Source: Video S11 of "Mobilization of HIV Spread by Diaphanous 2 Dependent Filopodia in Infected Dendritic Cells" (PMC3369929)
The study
The authors infect human monocyte-derived dendritic cells with fluorescently tagged HIV and film them live, often with CD4 T cells from the same donor, to study the infected cell surface and how newly made virus reaches other cells.

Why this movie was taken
The cells are infected with HIV iGFP (eGFP inserted in the viral Gag protein) in which the PTAP motif of Gag p6 is replaced by LIRL. PTAP normally recruits Tsg101, which is needed for budding virus to pinch off from the membrane. Green is Gag-eGFP, overlaid on transmitted light (DIC, grey). It is a single focal plane, exposed to reveal weak signals, so cell bodies can look overexposed. One panel; printed clock (h:min:s:ms) from about 1 min 8 s to 1 min 46 s; scale bar 6 µm. The text indicates dendritic cells, but the caption does not name the cell type or say whether T cells were added; the non-green cells are not labelled.

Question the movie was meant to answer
With the PTAP motif mutated, what do the surface and any protrusions of infected cells look like, where is the Gag signal, and does anything move?

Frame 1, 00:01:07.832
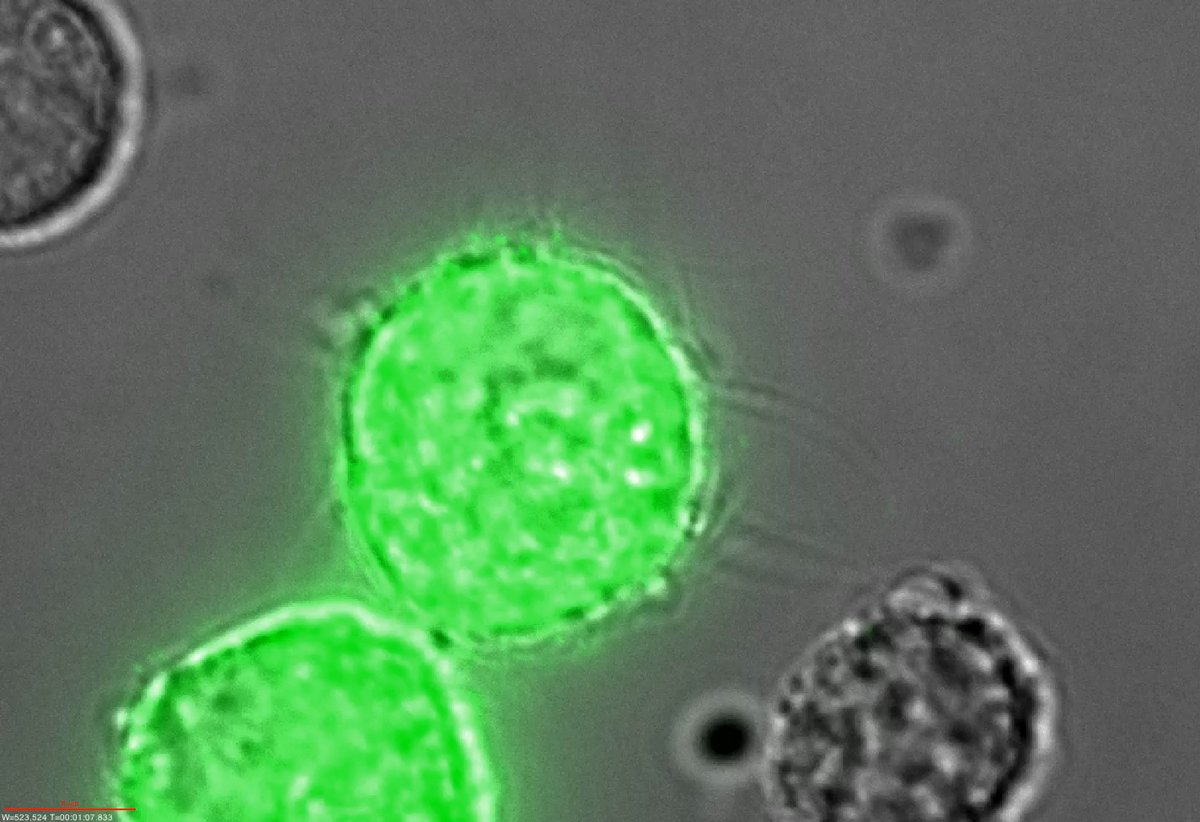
Two cells, probably dendritic cells, are making large amounts of HIV Gag: Gag-eGFP fills both cell bodies, while two neighbours do not fill with it and are either uninfected or not expressing it. Normally Gag is made in the cytosol, binds the inner face of the plasma membrane and assembles there into a bud. The PTAP motif in its p6 domain then recruits Tsg101, part of ESCRT-I, leading to ESCRT-III cutting the bud's neck. The LIRL mutant should still assemble but pinch off poorly, so buds would tend to stay tethered. The movie can therefore ask whether such Gag sits on the surface or on actin-based protrusions, and whether it moves with them.

At this moment the central infected cell is rounded, about 16 µm across, and touches the other infected cell. Its edge bears a fringe of short projections with small Gag-rich spots among them. Several hair-thin processes, probably filopodia, reach toward the Gag-negative granular cell; the lower ones end about 1 µm from its margin without resolved contact. Their shafts show in transmitted light and carry little obvious Gag, but a faint Gag speck lies just at the end of the curved upper one, where a bud held at a filopodial tip would sit. The granular cell has its own faint Gag spot at its near margin. The exposure saturates the infected cell body, so its interior cannot show where Gag is concentrated. Whether the spots are arrested buds, and whether anything moves, one frame cannot tell.

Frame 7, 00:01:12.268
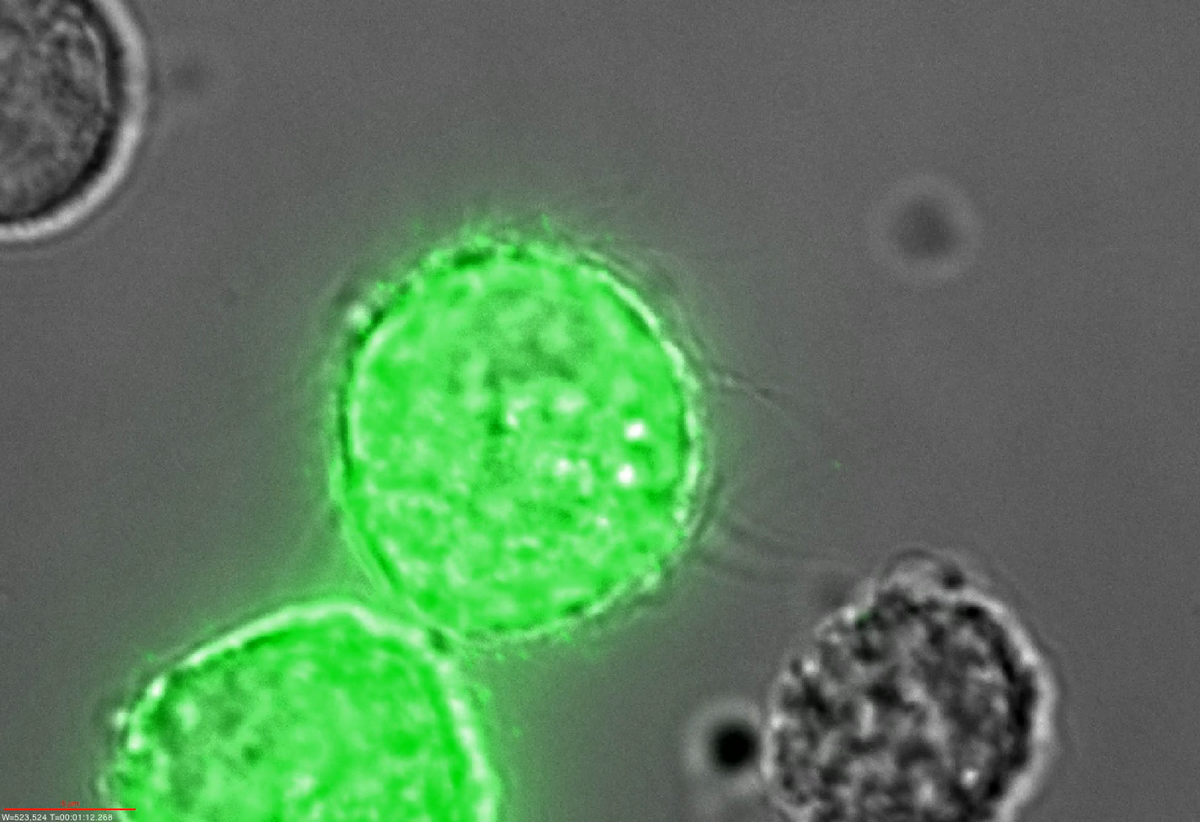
The infected cell holds its shape and its Gag load over these 4.4 seconds, while its thin processes bend and shift within a second or so. They stay rooted at the same places on the cell edge. The lower group curves more toward the granular cell but still makes no clear contact. Such swaying could come from thermal and fluid forces on flexible actin bundles, or from actin turnover and membrane flow at their bases; there is no clear growth or retraction, and a slight focus change alters how much of each process is visible.

In the first 1.5 seconds the faint Gag speck at the end of the upper process seems to travel with that end, by about 2 µm as the shaft swings, and is then lost as the end fades. That suits a bud carried on a filopodial tip, as expected of a release-defective mutant, though the speck is close to the noise. A brighter Gag spot then stays nearly still for about 1.5 seconds some 4 µm off the upper edge, too steady for a free virion, with no visible link to the cell. At the end another speck sits about 6 µm out, where the ends of the upper process and of a fainter one rising from the lower group converge, so its owner is unclear. The spots at the cell edge stay close to the surface.

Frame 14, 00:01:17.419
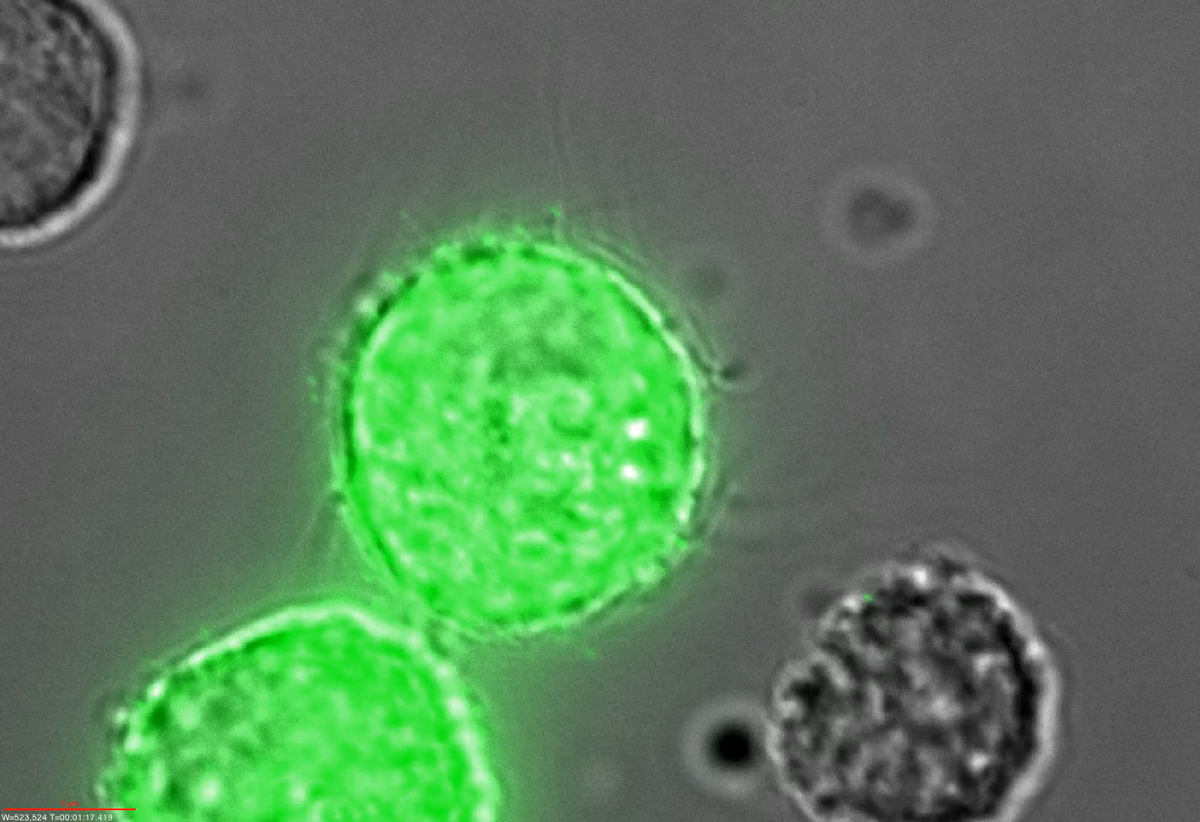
The infected cell keeps sweeping long, flexible processes through the medium around it. On the side facing the granular cell, the upper process goes from a thread several micrometres long to a short stub with a dark end, mostly within the first two seconds. That outpaces typical filopodial retraction by actin flow, so the process probably swung or folded out of the focal plane. The lower group meanwhile straightens along the granular cell's upper margin, ending about 1 µm from it without resolved contact. A hair-thin process, about 8 µm long, likewise comes into view on the far side from the infected partner; sudden growth is unlikely.

The Gag speck about 6 µm out does not leave with the upper process. It stays within about 1 µm of the same place for some 3 seconds after that process has shortened, at the end of a faint thread rising from the lower group, then fades. It is therefore probably a bud held on that second process. On the opposite side a Gag spot persists about 2 µm off the edge throughout, probably tethered too. A brighter speck farther above the cell jumps about 3 µm between frames, as a free particle or a fast-swinging tip could.

The granular cell's Gag spot becomes several times brighter, probably as it comes into focus, and shifts just under 1 µm together with the cell. This suggests bound Gag, perhaps a captured particle or an unseen process tip; whether it is on the surface or inside is unclear, and no transfer was seen.

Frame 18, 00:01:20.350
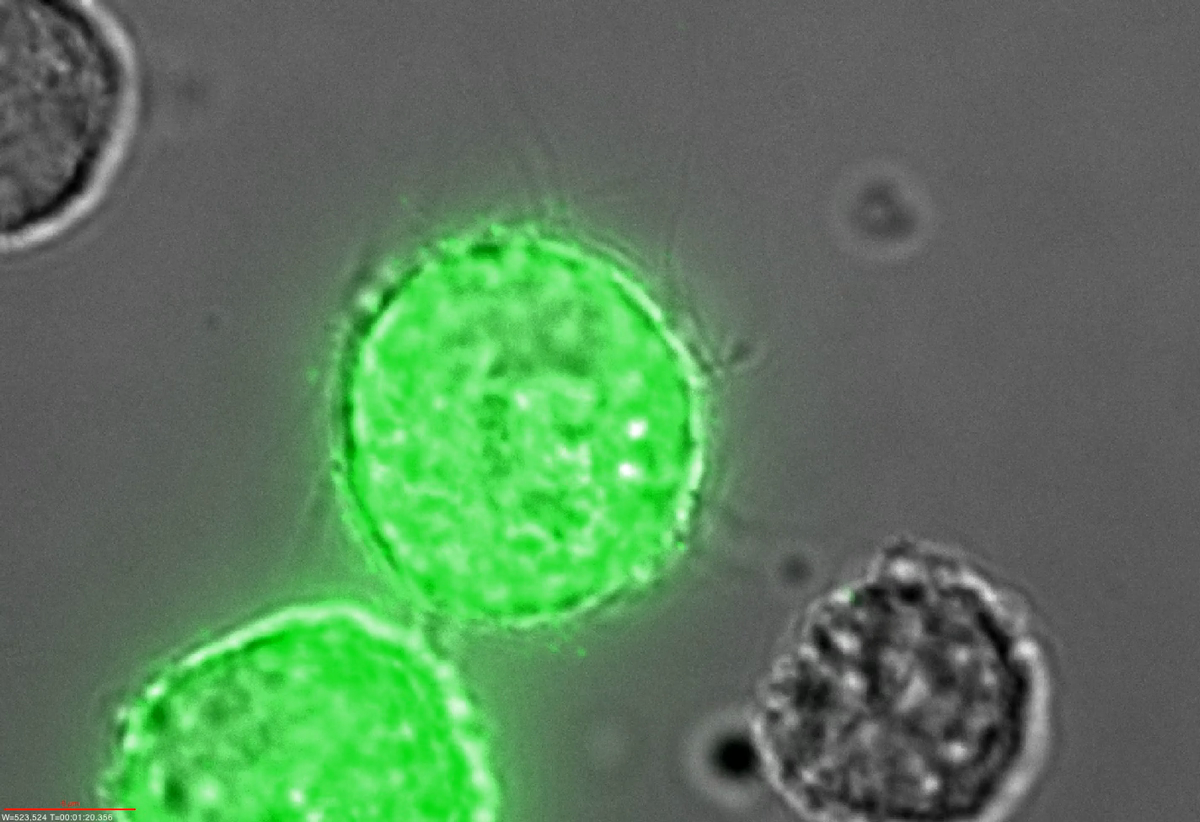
The Gag spot on the granular cell is travelling with that cell, which strengthens the case that the cell holds it. In the second half of these 2.9 seconds the granular cell shifts by somewhat under 1 µm, roughly toward the infected pair, and a small bulge becomes clearer at its upper edge. The spot keeps its place on the margin while the infected cell barely moves, so an unanchored process tip is now less likely, though a slack tether remains possible. The cell may be crawling, changing shape or being nudged by fluid; its changed internal texture also suggests rolling or a small focus shift.

The central infected cell's long processes keep bending on the side away from its infected partner, and another thin one comes into view. A Gag speck appears briefly, roughly in line with one process. It could be a tethered bud, but a single sighting cannot exclude a drifting particle. The Gag spots close to the cell edge largely stay put, with no release visible.

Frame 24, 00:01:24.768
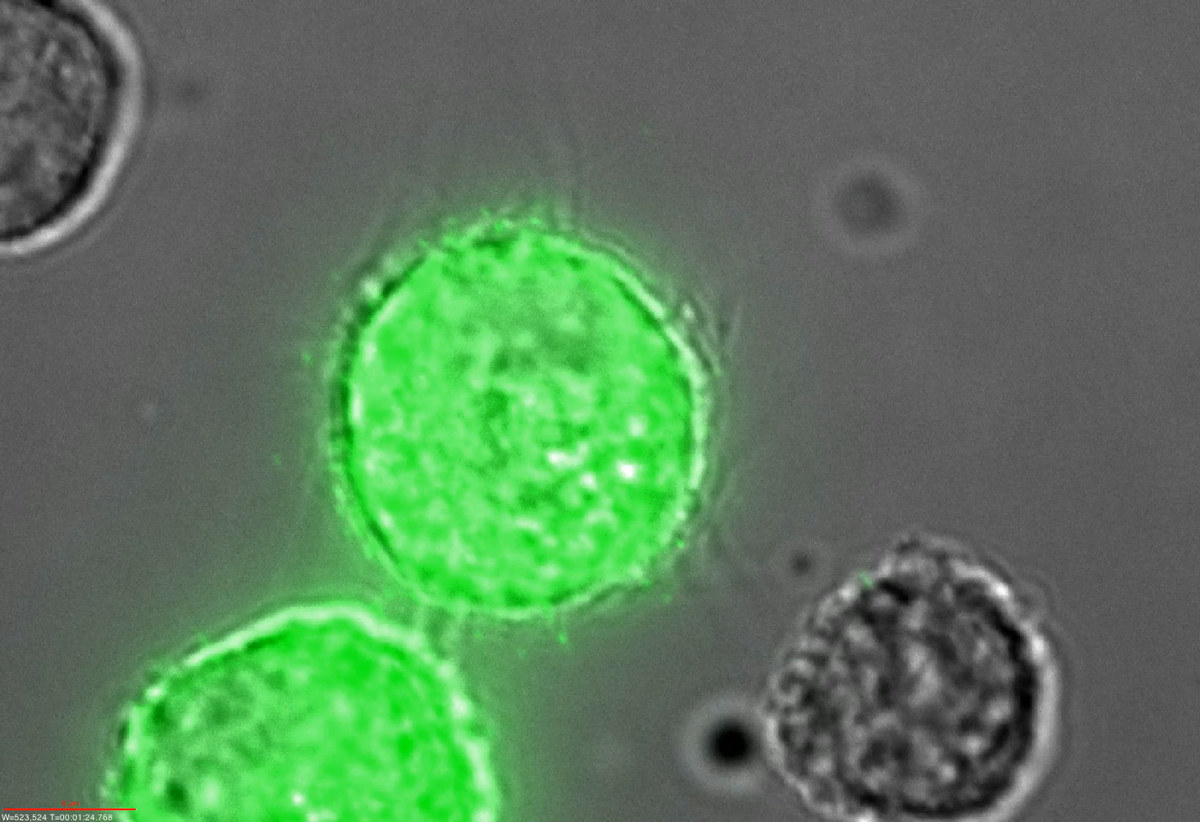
The infected cell probably keeps Gag tethered just outside its surface. On the side away from the granular cell, a Gag spot hovers about 1.5 µm off the edge through these 4.4 seconds, shifting by only about a micrometre. A free virus-sized particle should diffuse several micrometres in that time, so attachment is likely, as expected if LIRL-mutant buds cannot pinch off, but its tether is not resolved. A second, fainter spot close by creeps steadily about 2 µm along the edge, passing its neighbour's slower pace, so these spots are not simply carried by the cell; a leaning short process or sliding along the membrane could move it. Specks farther out are too faint or brief to judge.

The stub facing the granular cell persists for about three seconds, then is lost as thin processes appear close along the neighbouring edge. It may have folded back or left focus, as the earlier sweeping would suggest; retraction cannot be excluded.

The granular cell moves a further 0.5–1 µm, now sideways past the infected cell, and still carries its Gag spot. Nearby floating bodies drift differently, making a uniform current an insufficient explanation; crawling or rolling is possible. No process visibly joins the two cells.

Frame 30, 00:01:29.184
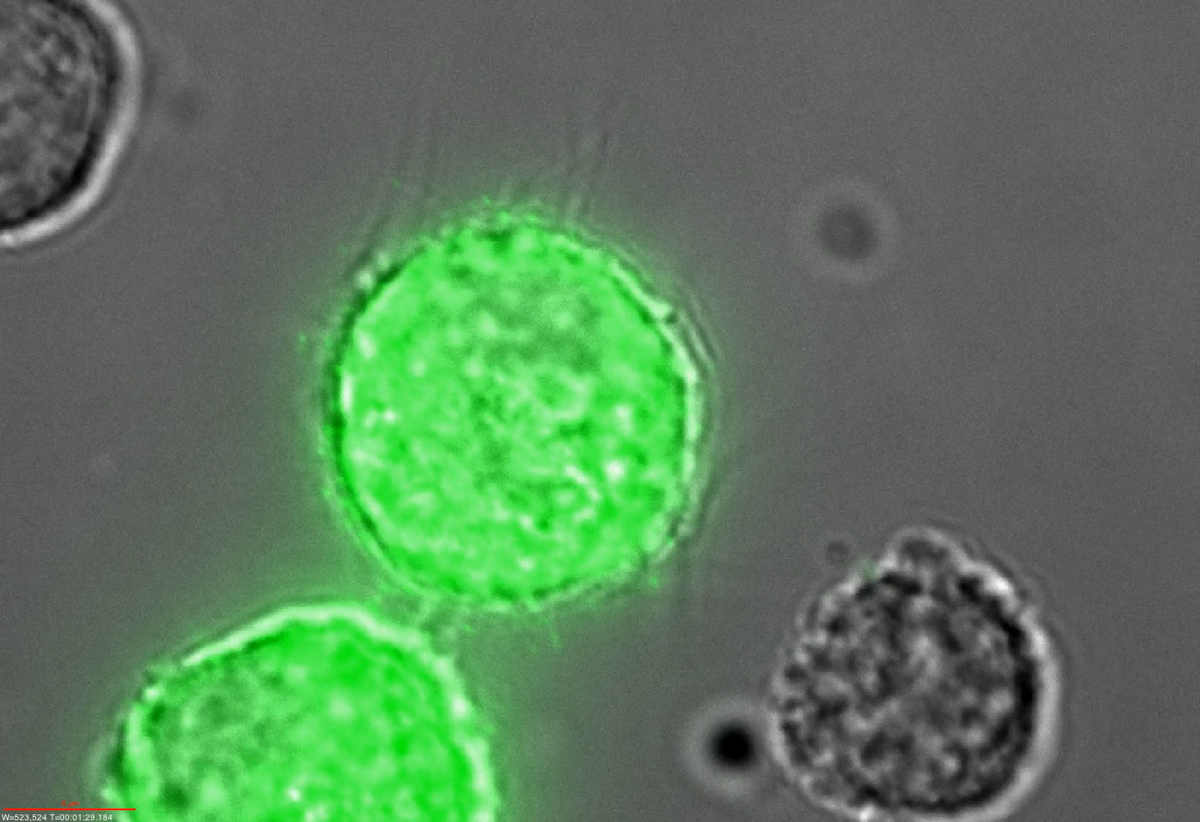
The infected cell keeps its processes extended: on the side away from its infected partner, at least two thin, nearly straight ones are now clearer, over 5 µm long and leaning the same way. They emerged gradually over these 4.4 seconds where faint threads already stood, so they probably swung into focus rather than grew. Most of their length carries little visible Gag, but in the last second a distinct Gag spot appears on or beside one of them, about 3 µm out from the cell. It could be a bud part-way along an actin process; overlap with a second process cannot be excluded. Other spots lie at or near the cell edge.

The Gag spot hovering about 1.5 µm off the edge is still there as the cell shifts slightly, further supporting a tether, and the neighbouring fainter spot keeps creeping along the edge by about another micrometre.

The granular cell has nearly stopped moving, and its upper bulge is now a rounder, bleb-like lobe about 2–3 µm wide. Local detachment of membrane from the cortex could produce this, as could a focus change. Its Gag spot dims and returns beside the lobe, without visible entry or a connecting process.

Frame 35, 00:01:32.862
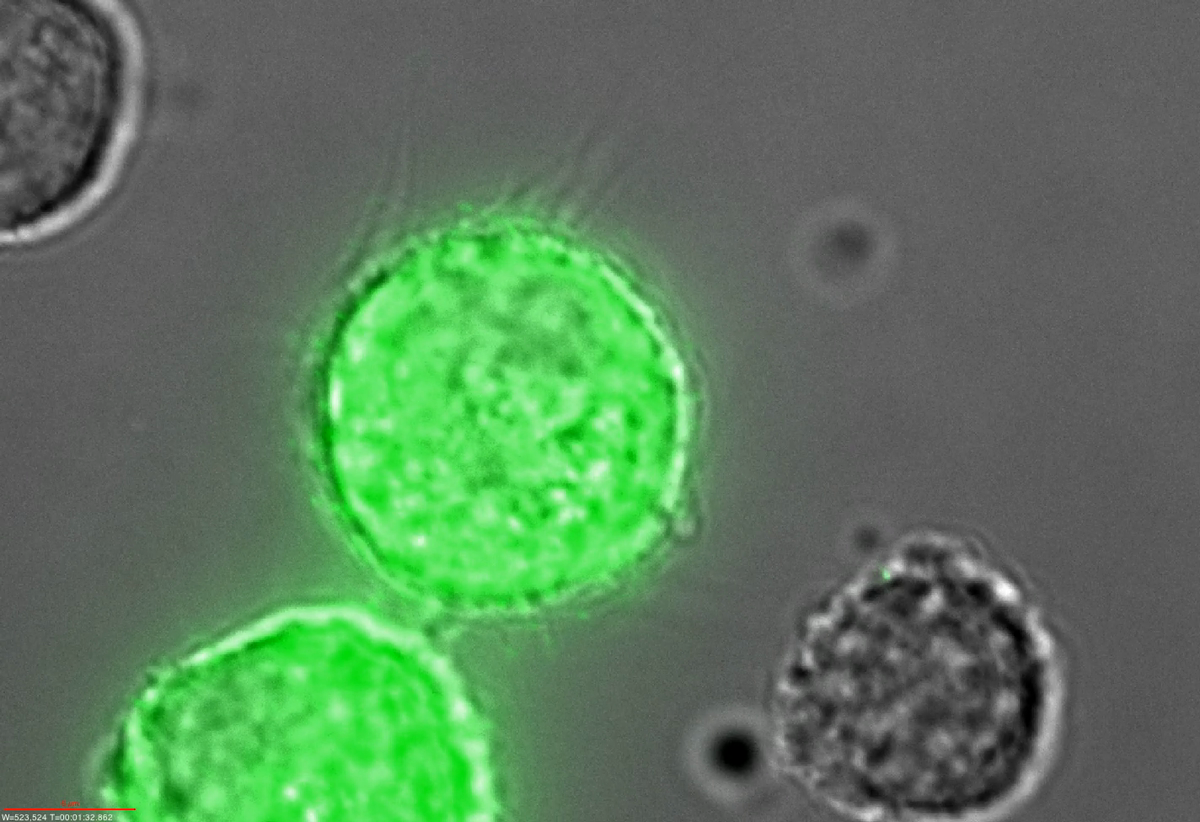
The infected cell's upright process carries a Gag speck at its tip. About 8 µm from the cell edge, at the end of a shaft now visible almost all the way out, the speck persists for about 1.5 seconds and moves only around 0.6 µm, in the direction the shaft tip leans; both then fade together. A free virion should usually wander farther, so a bud held at a filopodial tip is likely, although its attachment is not resolved. A second Gag spot, 2–3 µm out beside the same group, also stays with it as it tilts.

The processes pivot at their bases on the side away from the infected partner. One group tilts further toward the granular cell's side while the neighbouring group stays nearly upright. Because they splay apart as the cell body shifts about 0.5 µm the other way, simple drag on all of them cannot be the whole cause; independent bending, perhaps partly thermal, is likely. The spot hovering close to the edge fades at the end, without visible release.

The granular cell's Gag spot creeps just under 1 µm along the margin toward the base of the lobe, which barely moves. The bound Gag may be sliding with the membrane, or slight rolling may be carrying it; its sharper signal probably reflects focus.

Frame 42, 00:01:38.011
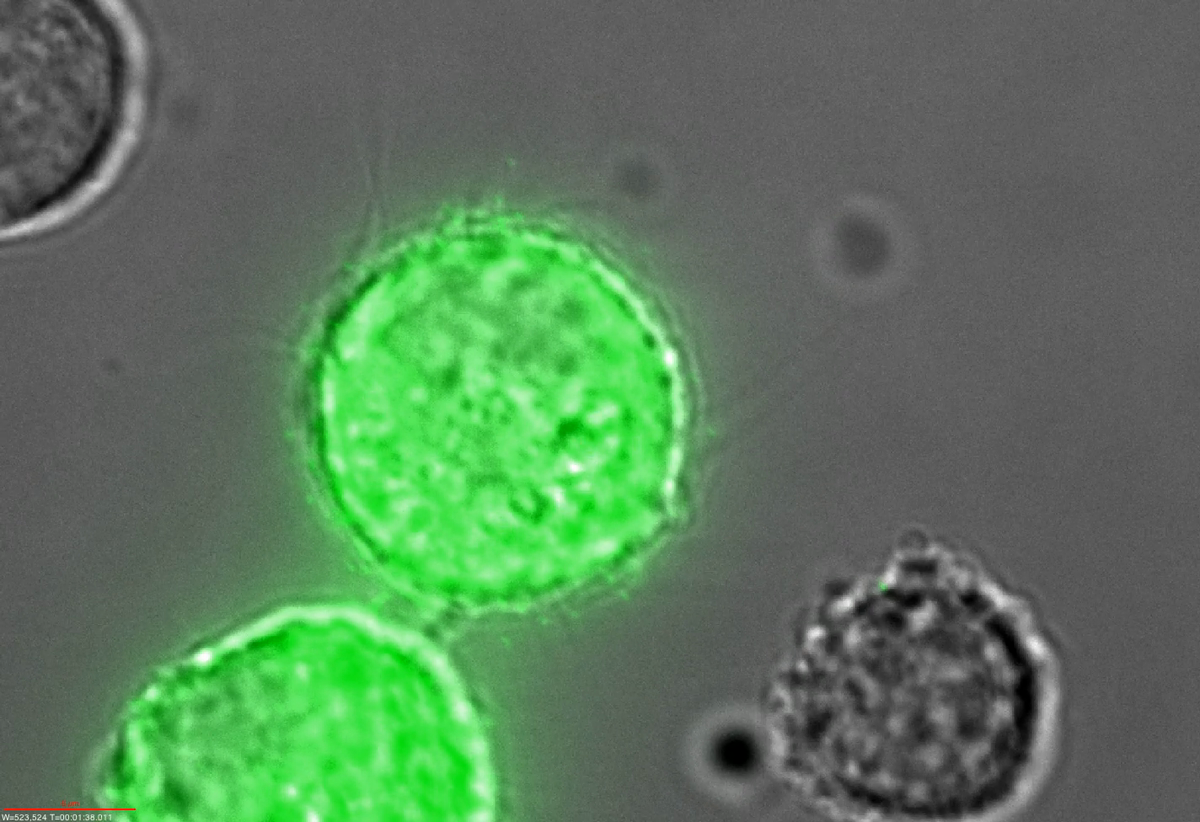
The infected cell's processes keep sweeping about their bases. The group leaning toward the granular cell's side tips over by roughly 50° in 4 to 5 seconds and ends lying almost flat along the cell edge, so its apparent loss is mainly a folding down rather than retraction. The upright group persists, its members crossing and spreading apart. New hair-thin processes then become faintly visible on the side facing the granular cell, one extending roughly 5 to 6 µm without reaching it; swinging into focus explains this better than sudden growth.

A Gag spot appears about 1 µm off that same edge and stays there over the last frames, beside the root of the new process. It may be a tethered bud near the process base; the distal shaft carries no obvious Gag. Another speck, 2 to 3 µm from the upper edge, stands above a short projection in the last frames and could be at its tip.

The granular cell's lobe narrows into a peak with a small knob, perhaps through cortical reshaping or slight rolling. Its Gag spot remains at the lobe's base, shifting only about 0.5 µm, which supports stable binding rather than visible transport or uptake.

